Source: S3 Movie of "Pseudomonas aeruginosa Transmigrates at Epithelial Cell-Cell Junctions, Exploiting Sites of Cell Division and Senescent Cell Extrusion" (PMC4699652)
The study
The authors add fluorescent P. aeruginosa to confluent layers of cultured epithelial cells and film them live in 3D, to learn whether, where and by what route the bacteria cross the layer, and which bacterial factors matter.

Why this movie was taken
To look at cell-cell junctions during infection. The cells are a polarized MDCK (dog kidney) monolayer expressing E-cadherin-EGFP (green, adherens junctions), with nuclei labelled by Hoechst 33342 (blue). The bacteria are strain CHA carrying mCherry (red), with working pili, flagellum and type 3 secretion system. Spinning-disk confocal; the methods give 40 z-planes 0.4 µm apart, one stack every 15 min, filming begun right after infection. The large lower panel is the (x,y) view; the narrow strip above appears to be the matching (x,z) side view. The printed clock appears to be hours:minutes, 00:00 to 06:30. No scale bar is visible in the frames.

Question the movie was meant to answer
What do the cells, their E-cadherin-labelled junctions and the bacteria do over time, and where are the bacteria relative to the junctions?

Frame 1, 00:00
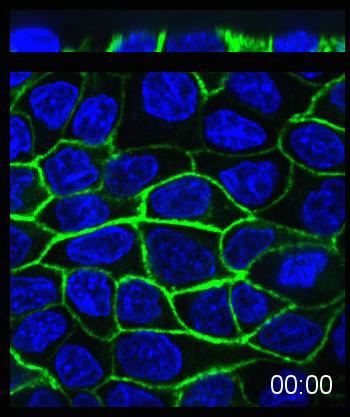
The MDCK cells form a closed epithelial sheet, and it still looks intact as infection begins. Neighbouring cells hold together through E-cadherin, whose extracellular domains bind across the intercellular gap while its tail couples through catenins to actin. In polarized MDCK cells, tight junctions sit above this belt, sealing the paracellular path and helping keep apical and basolateral membranes distinct. E-cadherin-EGFP outlines essentially every cell without an obvious gap, and the side view shows it running down the lateral walls between nuclei in a single layer. Some contacts are much brighter than others, probably because cells express different amounts of the fusion protein or because slanted walls are cut obliquely, so a dim border need not be a weak one. Most nuclei are rounded or oval with textured chromatin and show no widespread shrinkage or fragmentation.

No mCherry-labelled CHA bacteria are evident in either view; those just added are probably still in the medium or outside these planes. Their flagella and pili can support motility and attachment, and their type 3 secretion system can inject toxins that disrupt host cells, including the actin supporting junctions. The test is whether bacteria cross between intact neighbours, or first need a junction to open or a cell to be lost.

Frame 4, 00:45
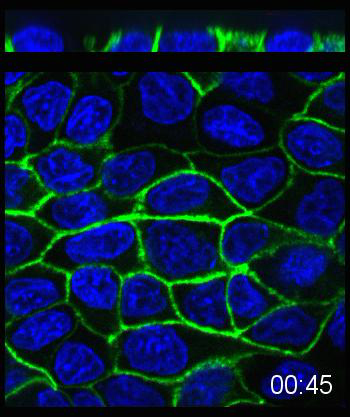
The monolayer keeps its adhesions through the first 45 minutes, with no sign yet that infection has opened a path between cells. Individual cells can be followed with the same neighbours throughout. E-cadherin stays continuous along their shared borders and down the lateral walls in the side view, while borders bend and corners shift only slightly. Living junctions are maintained dynamically: cadherin is endocytosed and replaced while actomyosin pulls on the contacts, so small shape changes are expected even without infection. Where E-cadherin spreads into a grainy band beside a nucleus, as in a cell at the lower margin, the focal plane is probably grazing a sloping wall rather than showing internalised cadherin.

One cell already behaves differently. In the large right-hand cell, an unusually bright, smooth nucleus dims by about a quarter while nuclei elsewhere keep their signal, so it is probably moving out of this plane; its E-cadherin border stays closed. No CHA bacterium can be identified among the cells. A barely detectable mCherry trace high above the layer in the side view could be an arriving bacterium, but is too faint to count. Contact has probably been too sparse or too recent for toxin injection to damage these cells visibly.

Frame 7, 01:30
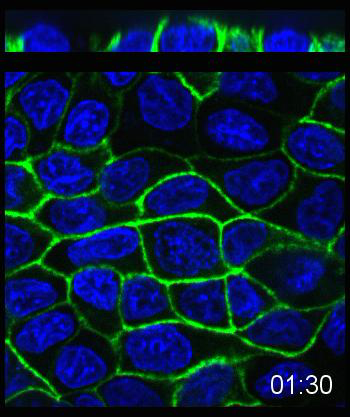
The MDCK sheet remains sealed and is still remodelling its contacts, with no cell lost and no neighbours separating. Several E-cadherin bands that were broad or grainy, including those beside the upper central cells, have narrowed into cleaner borders. These walls may have become more upright in the imaged plane as actomyosin tension shifted; thinning alone does not show cadherin loss, because the contacts stay continuous.

The central cell changes most: its upper border bows outward while its nucleus becomes slightly more compact and its chromatin more distinctly speckled. The side view, which cuts through this same cell, shows its nucleus and E-cadherin walls reaching higher than before, so the cell is bulging upward. Early mitotic condensation with rounding is the likeliest reading, although early stress could look similar and no chromosomes have aligned.

The nucleus of the large right-hand cell keeps fading from this plane, so its displacement is gradual and sustained rather than a passing focal shift. Its border remains closed.

No CHA bacterium is identifiable at a junction, so these changes cannot be tied to local bacterial attack.

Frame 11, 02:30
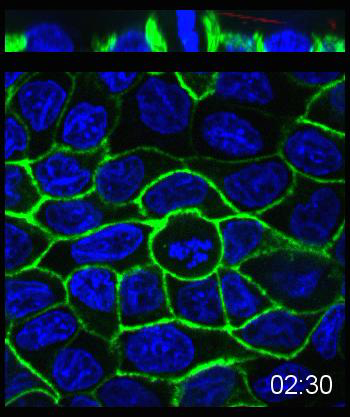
The central MDCK cell has entered mitosis while keeping its E-cadherin contacts with its neighbours. That settles the earlier doubt: the speckled chromatin was prophase condensation. By 02:00 its chromosomes had separated from the cytoplasmic background as thick clumps, so the nuclear envelope had probably broken down, and the cell had become round. In MDCK cells, actomyosin contraction and hydrostatic pressure drive this rounding and create space to divide [PMC4696517]. By 02:30 the chromosomes form a band more than twice as wide as it is thick in the side view, where it stands upright through the imaged depth. They are therefore gathering into a rough vertical plate, although lumps still project from it, consistent with late prometaphase; 30 minutes in this state does not by itself show an arrest.

E-cadherin still encircles the cell, though one border has become scalloped and a neighbouring corner has thickened, probably through uneven cortical tension or folded membrane.

CHA bacteria are now detectable above the sheet: an oblique mCherry streak beside the dividing cell probably records one swimming during stack acquisition. None has visibly entered a junction.

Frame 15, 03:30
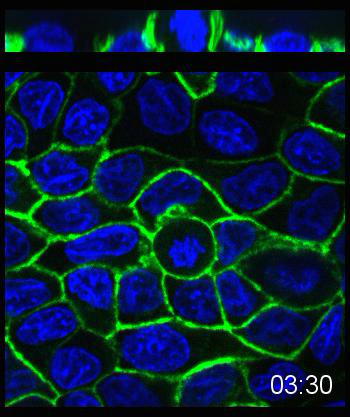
The mitotic cell is still before visible anaphase about 90 minutes after its chromosomes condensed into clumps, which may be a delay. Alignment itself progresses: from 02:45 to 03:15 the chromosomes form an elongated, fairly narrow plate with a few still projecting. At 03:30 that plate is replaced by a compact rosette, broad both in the imaged plane and in the side view. The plate has probably turned or tilted, or anaphase is just starting, but no separate sister sets can be resolved. Incomplete attachment may have kept the spindle checkpoint active earlier; Hoechst, repeated illumination or infection could also slow mitosis, and the movie can't separate these.

The cell's outline also becomes smaller and rounder, mostly after 03:15, while grainy E-cadherin and small loops collect outside it, first toward the left-hand neighbour and then above, where the adjoining nucleus is indented. The cell has probably contracted or lifted partly upward, leaving adherent membrane folded or internalised at the contact. Its E-cadherin rim is thinner but still closed, so this is remodelling rather than an open gap.

The rest of the sheet holds. CHA bacteria appear only as a brief mCherry trace above the layer at 02:45, with none visible at the reshaped junction.

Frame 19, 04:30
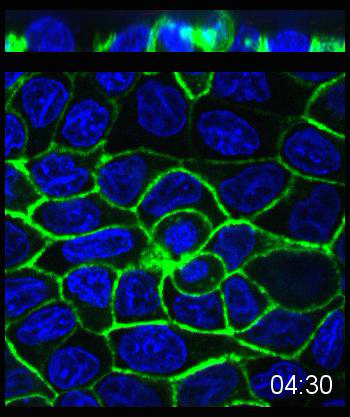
The central MDCK cell has divided, and its two daughters are rebuilding their place in the sheet without opening a visible gap. Two cells replace it by 03:45, so any mitotic delay was temporary: the spindle checkpoint was evidently satisfied, and anaphase and furrowing fell between stacks. The division was tilted. In the side view, one chromatin mass extends deep into the layer while that of the lower daughter lies near the top, so the lower daughter begins the return from a higher position. Both profiles in the imaged plane are small at first. By 04:30 they have widened and the compact chromatin has expanded, consistent with spreading back down and nuclear reassembly.

E-cadherin becomes concentrated in a broad sheet between the daughters and where they meet their left-hand neighbours. In other epithelia, the furrow draws neighbouring membranes inward while a new daughter contact forms; folded membrane and cadherin clustering probably both contribute here.

The large cell to the right completes the gradual disappearance of its nucleus from this plane while its border stays closed; nuclear displacement or bulging seems likelier than lysis. CHA bacteria appear only as brief mCherry traces above the layer.

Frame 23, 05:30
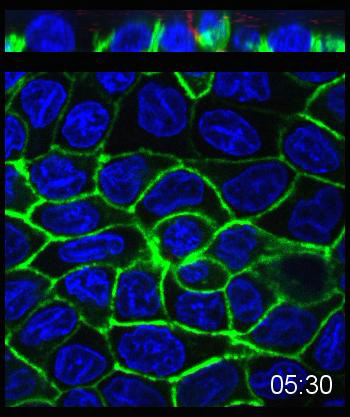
CHA bacteria are now gathering at the newly divided cells and reaching down between them, just as the daughters' contact comes apart at one end. By 05:00 an mCherry signal sits over the boundary between the daughters in the side view. At 05:15 there is also a deep signal, near the bottom of the slice at the foot of their E-cadherin-rich contact, the first mCherry seen at depth. By 05:30 a column descends from above between the daughters to that contact, and a faint spot appears in the imaged plane beside the left-hand E-cadherin cluster.

E-cadherin joined this cluster to the daughters' contact without a break at 05:00, but at 05:15 a dark space separates them, and the E-cadherin sheet between the daughters has narrowed in the side view. Post-mitotic remodelling may have left a weak seal that bacteria exploit, though the dark space could be daughter cytoplasm, and the bacteria may have helped loosen the contact. Signal and opening appear in the same stack, so their order is unresolved. The upper daughter's nucleus stays large and rounded, so the cell is not obviously dying.

In the large right-hand cell, the sharp E-cadherin border becomes a grainy, inward-spreading band, probably because neighbours slope beneath a rising cell; extrusion is possible, but no bacteria are visible there. Elsewhere the junctions hold, despite more mCherry traces above the layer.

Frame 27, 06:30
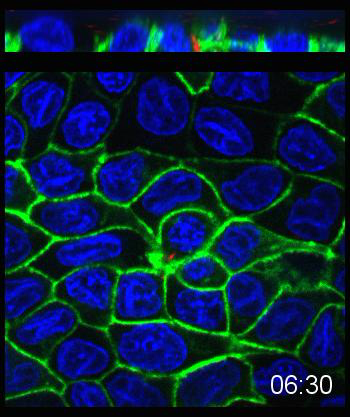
CHA bacteria now penetrate the MDCK sheet between the new daughters while nearly every other junction holds. The earlier deep signals were not yet stable entry, since little mCherry remains at depth at 05:45. It returns at mid-height by 06:00 and persists, its lower end descending in each stack until it reaches the bottom of the side view at 06:30, so these bacteria have probably lodged there. That bottom is not the base of the cells, because the slice ends while nuclei are still broad. Bacteria lie against the clustered E-cadherin at the daughters' left-hand corner, and at 06:30 a second speck appears just past the cluster, on the border between neighbouring cells. Local, incomplete resealing after division probably offered the route, with pili, flagella and injected toxins possibly helping. The main spot lies just inside the upper daughter's apparent outline, so uptake into that cell remains possible, and exit beneath the sheet isn't shown.

Meanwhile E-cadherin bridges the gap again, more weakly from 05:45 and as a continuous band by 06:30, so the contact may be reforming around the bacteria. Both daughters keep rounded, unfragmented nuclei. The lower daughter's nucleus, which had stood high in the layer, largely leaves the slice by 06:15 while its tall E-cadherin profile becomes lower and ragged, through settling, a sideways shift or local junction disruption.

The large right-hand cell's dark interior shrinks as grainy E-cadherin closes inward. This strengthens the case for extrusion, with neighbours closing beneath it, but no bacteria are visible there.

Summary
An MDCK sheet stays sealed because neighbours hold each other through E-cadherin coupled to contractile actin, and these contacts must be remodelled whenever a cell divides or leaves. From 00:00 to 01:30 the contacts shifted slightly without opening. The central cell then condensed its chromosomes, rounded up by about 02:00, gathered them into a rough upright plate by 02:30 and stayed in mitosis past 03:30, its E-cadherin rim closed while folded or internalised cadherin gathered outside it. A tilted division left two daughters by 03:45, one standing higher, with dense E-cadherin between them and where they met their left-hand neighbours. CHA bacteria, until then seen only as passing traces above the layer, gathered over the daughters' boundary from 05:00. At 05:15 the E-cadherin contact came apart at one end and mCherry first appeared at depth. A column reached down between the daughters at 05:30, little remained at 05:45, and signal persisted from 06:00 to 06:30 while E-cadherin bridged the gap again. Meanwhile the large right-hand cell lost its nucleus from the plane gradually, from the first hour to 04:30, and E-cadherin then closed inward around it, probably during extrusion. Other junctions largely held, without widespread cell death.

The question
The movie answers this partly. Most junctions stay continuous throughout, so general junction collapse is not needed for bacteria to get in. The bacteria penetrate at one place, between two new daughters and beside the E-cadherin cluster left by their division: 05:15 shows the break and the first deep signal, and 06:00 to 06:30 show persistent signal. A second speck on a nearby cell border at 06:30 hints at local spread. Frames 03:30 and 04:30 show the remodelling that came before. The precise route stays open, because the main spot could lie between cells or just inside the upper daughter. Exit beneath the sheet isn't shown, since the side view ends within the nuclei rather than at the cell base. One event without an uninfected or mutant control cannot establish division as the cause, or say which bacterial factors matter.

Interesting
1. Mitosis may be slow: condensed chromosomes persist for at least 90 minutes, although they form a rough plate well before division. Infection, Hoechst or light exposure could delay anaphase. I'm confident of the duration but not that it is abnormal or why. Time mitoses with a histone reporter, with and without bacteria, dye and toxin secretion.

2. E-cadherin stays clustered at one corner of the daughters for more than two hours after division, yet its link to the daughters' contact breaks at 05:15 and is bridged again from 05:45. The break is clear in this plane; whether it is a leak, and whether bacteria cause it, is a guess. Label surface E-cadherin and ZO-1, image faster than every 15 minutes, and test local leakage with a fluorescent tracer.

3. The large right-hand cell probably extrudes, with its nucleus leaving the plane by 04:30 and grainy E-cadherin closing inward by 06:30, yet no bacteria are visible there. Elsewhere, P. aeruginosa binds extruded apoptotic MDCK cells strongly [PMC5158079], so bacteria may sit above this plane; the side view doesn't cover this cell. I'm moderately sure of extrusion. Full z-stacks with actin and caspase reporters would test this, and counting entries at many divisions and extrusions would compare the two sites.

